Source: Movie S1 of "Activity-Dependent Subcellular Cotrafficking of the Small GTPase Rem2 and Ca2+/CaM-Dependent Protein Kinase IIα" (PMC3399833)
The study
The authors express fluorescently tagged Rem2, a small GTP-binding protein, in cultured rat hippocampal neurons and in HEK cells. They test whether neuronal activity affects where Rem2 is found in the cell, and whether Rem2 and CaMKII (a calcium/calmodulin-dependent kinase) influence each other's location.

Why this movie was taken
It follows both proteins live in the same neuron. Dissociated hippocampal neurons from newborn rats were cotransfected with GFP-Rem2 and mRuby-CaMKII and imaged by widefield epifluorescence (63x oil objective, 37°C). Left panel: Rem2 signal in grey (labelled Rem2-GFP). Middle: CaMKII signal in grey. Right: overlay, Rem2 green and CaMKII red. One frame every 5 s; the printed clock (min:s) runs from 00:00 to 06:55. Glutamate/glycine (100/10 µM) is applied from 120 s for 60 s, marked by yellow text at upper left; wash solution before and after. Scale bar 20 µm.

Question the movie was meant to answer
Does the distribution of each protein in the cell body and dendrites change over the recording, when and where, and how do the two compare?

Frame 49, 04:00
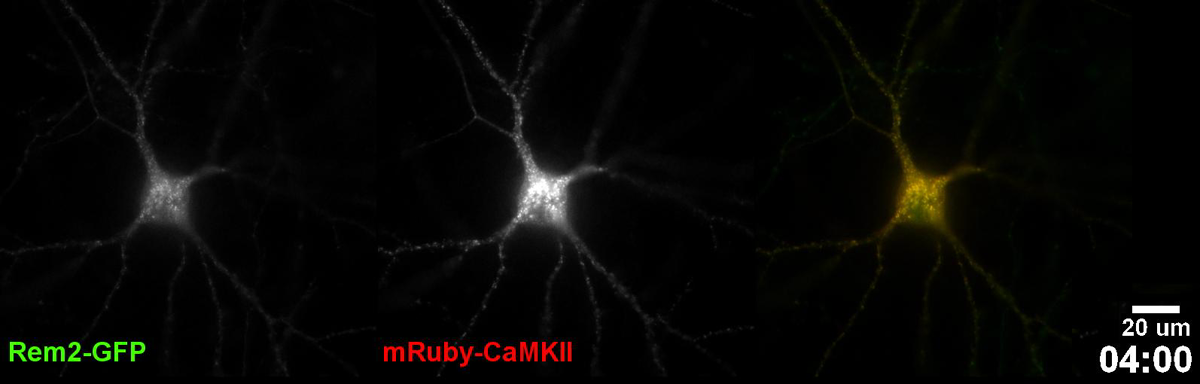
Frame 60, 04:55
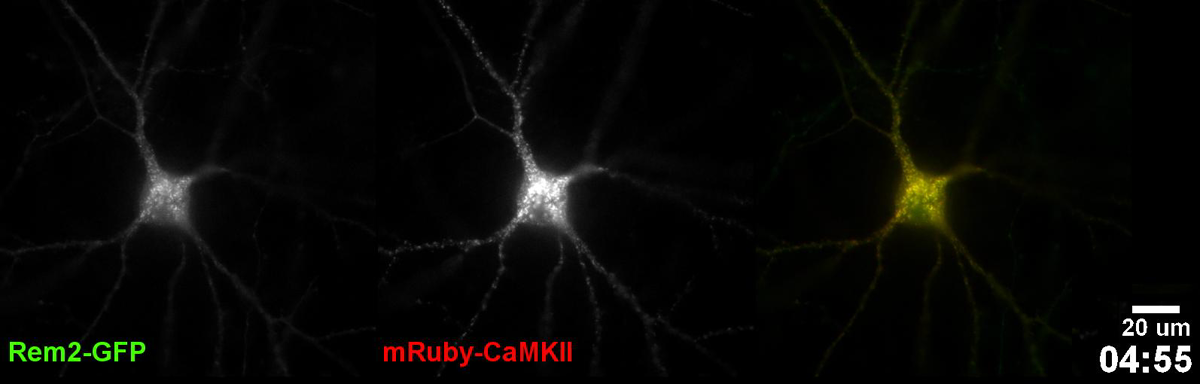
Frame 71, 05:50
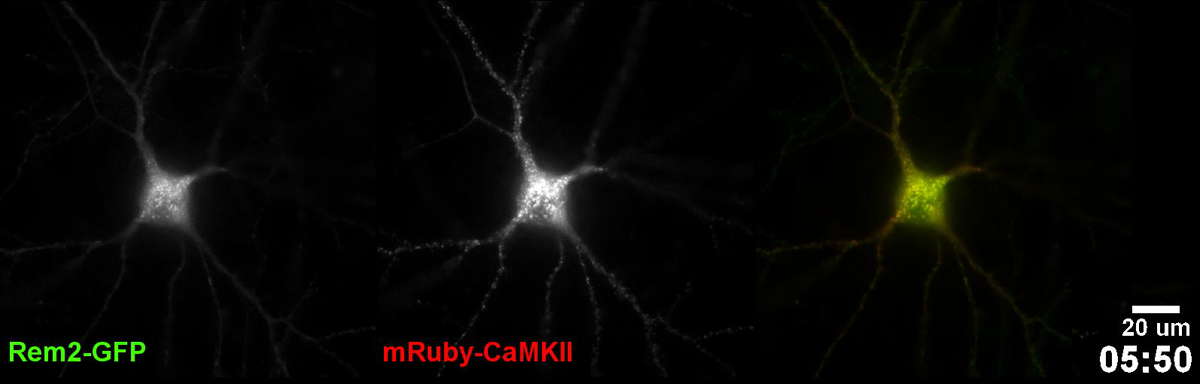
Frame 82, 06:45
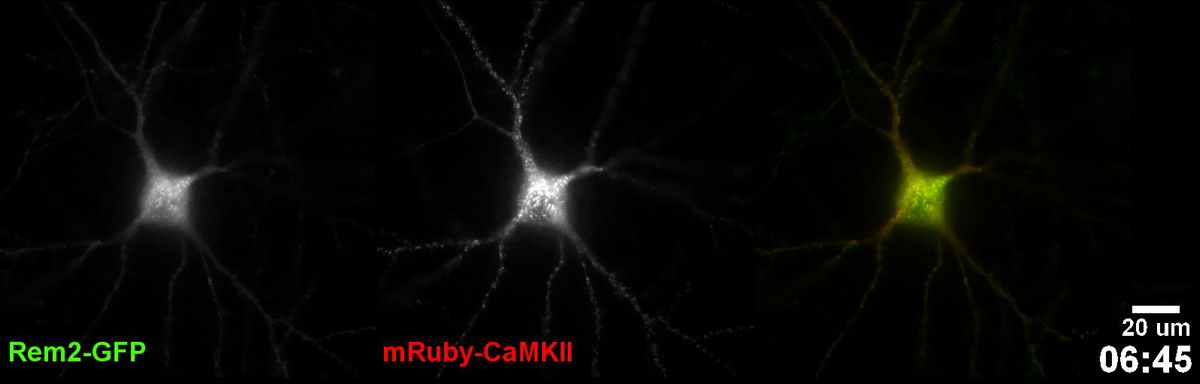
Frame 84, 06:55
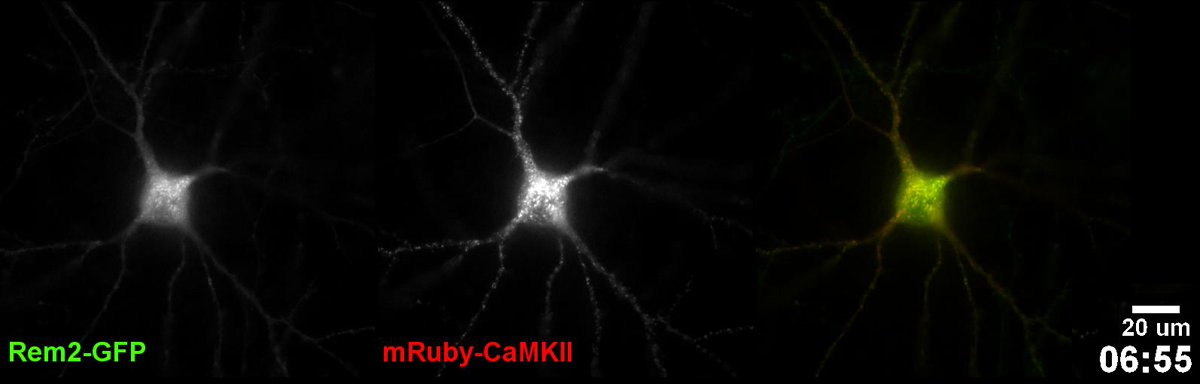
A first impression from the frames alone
Rem2 leaves shared clusters from the farther dendrites inward, while CaMKII stays clustered in the same places. Seen: Rem2 beads fade from about 04:20 in the farther dendrites, then from the shaft next to the soma at about 05:05 to 05:30, then only partly from the soma by 06:55. CaMKII remains punctate along all of these stretches. Clustered CaMKII is therefore not sufficient to hold Rem2. Inference: Rem2 may be held by calcium/calmodulin or by an active CaMKII conformation that lapses as calcium falls, soonest in thin processes with much membrane per volume. Rivals are a higher density of somatic binding sites, or a second CaMKII partner displacing Rem2. The background asks how the two distributions compare, but does not predict a separation ordered by compartment.

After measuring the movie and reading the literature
Rem2 quits dendrite CaMKII clusters before somatic ones
In the one neuron filmed, a glutamate pulse gathers Rem2 and CaMKII into the same spots, and Rem2 then fades from spots in the farther dendrites about a minute before those in the cell body, while CaMKII stays in most of them.

First, what is missing: there is one neuron and no other movie, no calcium or pH signal, and the authors' 27-cell summary states the opposite order. The legend of Fig S2 says dendritic Rem2 clusters persist while somatic ones dissipate after about five minutes. The cause below is therefore untested, and generality is doubtful.

What is seen holds up. After glutamate/glycine, Rem2 and CaMKII become beaded in the same places. Then they part. I first measured spots chosen on lasting CaMKII, which could favour the claim, so I repeated it with 411 spots chosen on Rem2 alone at its peak. Rem2 contrast falls to half at 300 s in spots beyond 35 px and at 375 s in the soma: a difference of 75 s [60-85] between soma and far dendrite. Absolute spot brightness gives the same order, so this is not only dilution by recovering GFP. CaMKII at the far spots is at 0.95-1.00 of its peak after refocus, Rem2 at about 0.5. Far precedes near in 3 of 4 testable dendrites; in the fourth, on the right, the order is reversed and both channels dip, a focus effect.

Limits: a defocus at 285-340 s cuts far CaMKII contrast by about a quarter, so the half-times are approximate. CaMKII itself declines to 0.58 in the proximal 20-50 px. The order is two zones with a change near 8-21 um, not an inward wave. By the end, soma and dendrites have lost Rem2 to a similar extent.

Total Rem2 intensity also splits at about 295 s: the soma recovers relative to CaMKII, and dendrites fall to 0.6-0.7. This may be Rem2 leaving dendrites, or lasting dendritic acidity.

The likeliest cause is lapse of a calcium/calmodulin hold, since the paper shows that chelation disperses Rem2 and that calmodulin binding is needed. The membrane-per-volume idea is not supported: distance predicts loss weakly and width not at all.

The source has part of this. Fig 6C plots somatic Rem2 falling while CaMKII holds. The Fig 6A dendrite inset already shows CaMKII puncta with little Rem2 beside shared somatic puncta. What is left as new is the time order, in one cell: dendritic spots gain Rem2 and lose it before the soma. An approximation of the authors' metric also shows the dendritic decline here, so this cell either is atypical or is hidden by averaging. No search found the order reported.

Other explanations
1. Focus or display (5% as the whole cause). It does contribute at 285-340 s, but after refocus far CaMKII is at 0.95-1.00 and Rem2 at about 0.5.
2. GFP dequenching diluting contrast (5%). GFP dims ~38% and mRuby much less. Absolute spot brightness also falls, to 0.34 far and 0.61 in soma, so dilution alone fails. A lasting, dendrite-only acid quench would lower brightness but not relative contrast.
3. More or tighter somatic binding sites, or Rem2 draining from dendrites toward the soma (22%). Dendrite/soma Rem2 total drops to 0.67 (CaMKII 0.94) as clusters fade; a compartment difference in pH could mimic it.
4. Competing partner, CaMKII phosphorylation change or membrane-lipid change (16%). Untested.
5. Bleaching (2%). About 6% in both channels before stimulation; does not lower normalised contrast.

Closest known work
Nearest: PMC3399833 (source, opened). Same: co-clustering, calcium/calmodulin dependence, somatic Rem2 decline with CaMKII sustained, Rem2-poor dendritic CaMKII puncta in a still. Left as new: in one neuron, dendritic spots first hold Rem2 and then lose it before the soma does, opposite to the order in the S2 legend.
PMC11039796 (opened by keyword): glutamate-induced CaMKII clusters last at least 1 h in hippocampal cultures; same persistence, no Rem2.
PMC11244776 (opened by keyword): Rem2 restrains CaMKII at synapses; keyword hits only in references, no release kinetics seen.
Abstract only: PMC6592955 (CaM leaves CaMKII in spines in ~3 s), PMC9795003 (calcium rises faster in dendrites).

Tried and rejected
Variance-based texture contrast: confounded by focus after ~350 s. CaMKII-selected spots alone: biased toward lasting CaMKII, so repeated with Rem2-selected spots split into even and odd frames. Green-only neurites as pH control: never dimmed, so uninformative. Width dependence: none. Steady inward wave: not supported, two zones only. One region in a check was spoiled by the printed label; those rows were removed later. Searches on calcium recovery, CaMKII self-association, partner release and Rem2 localisation found no match.

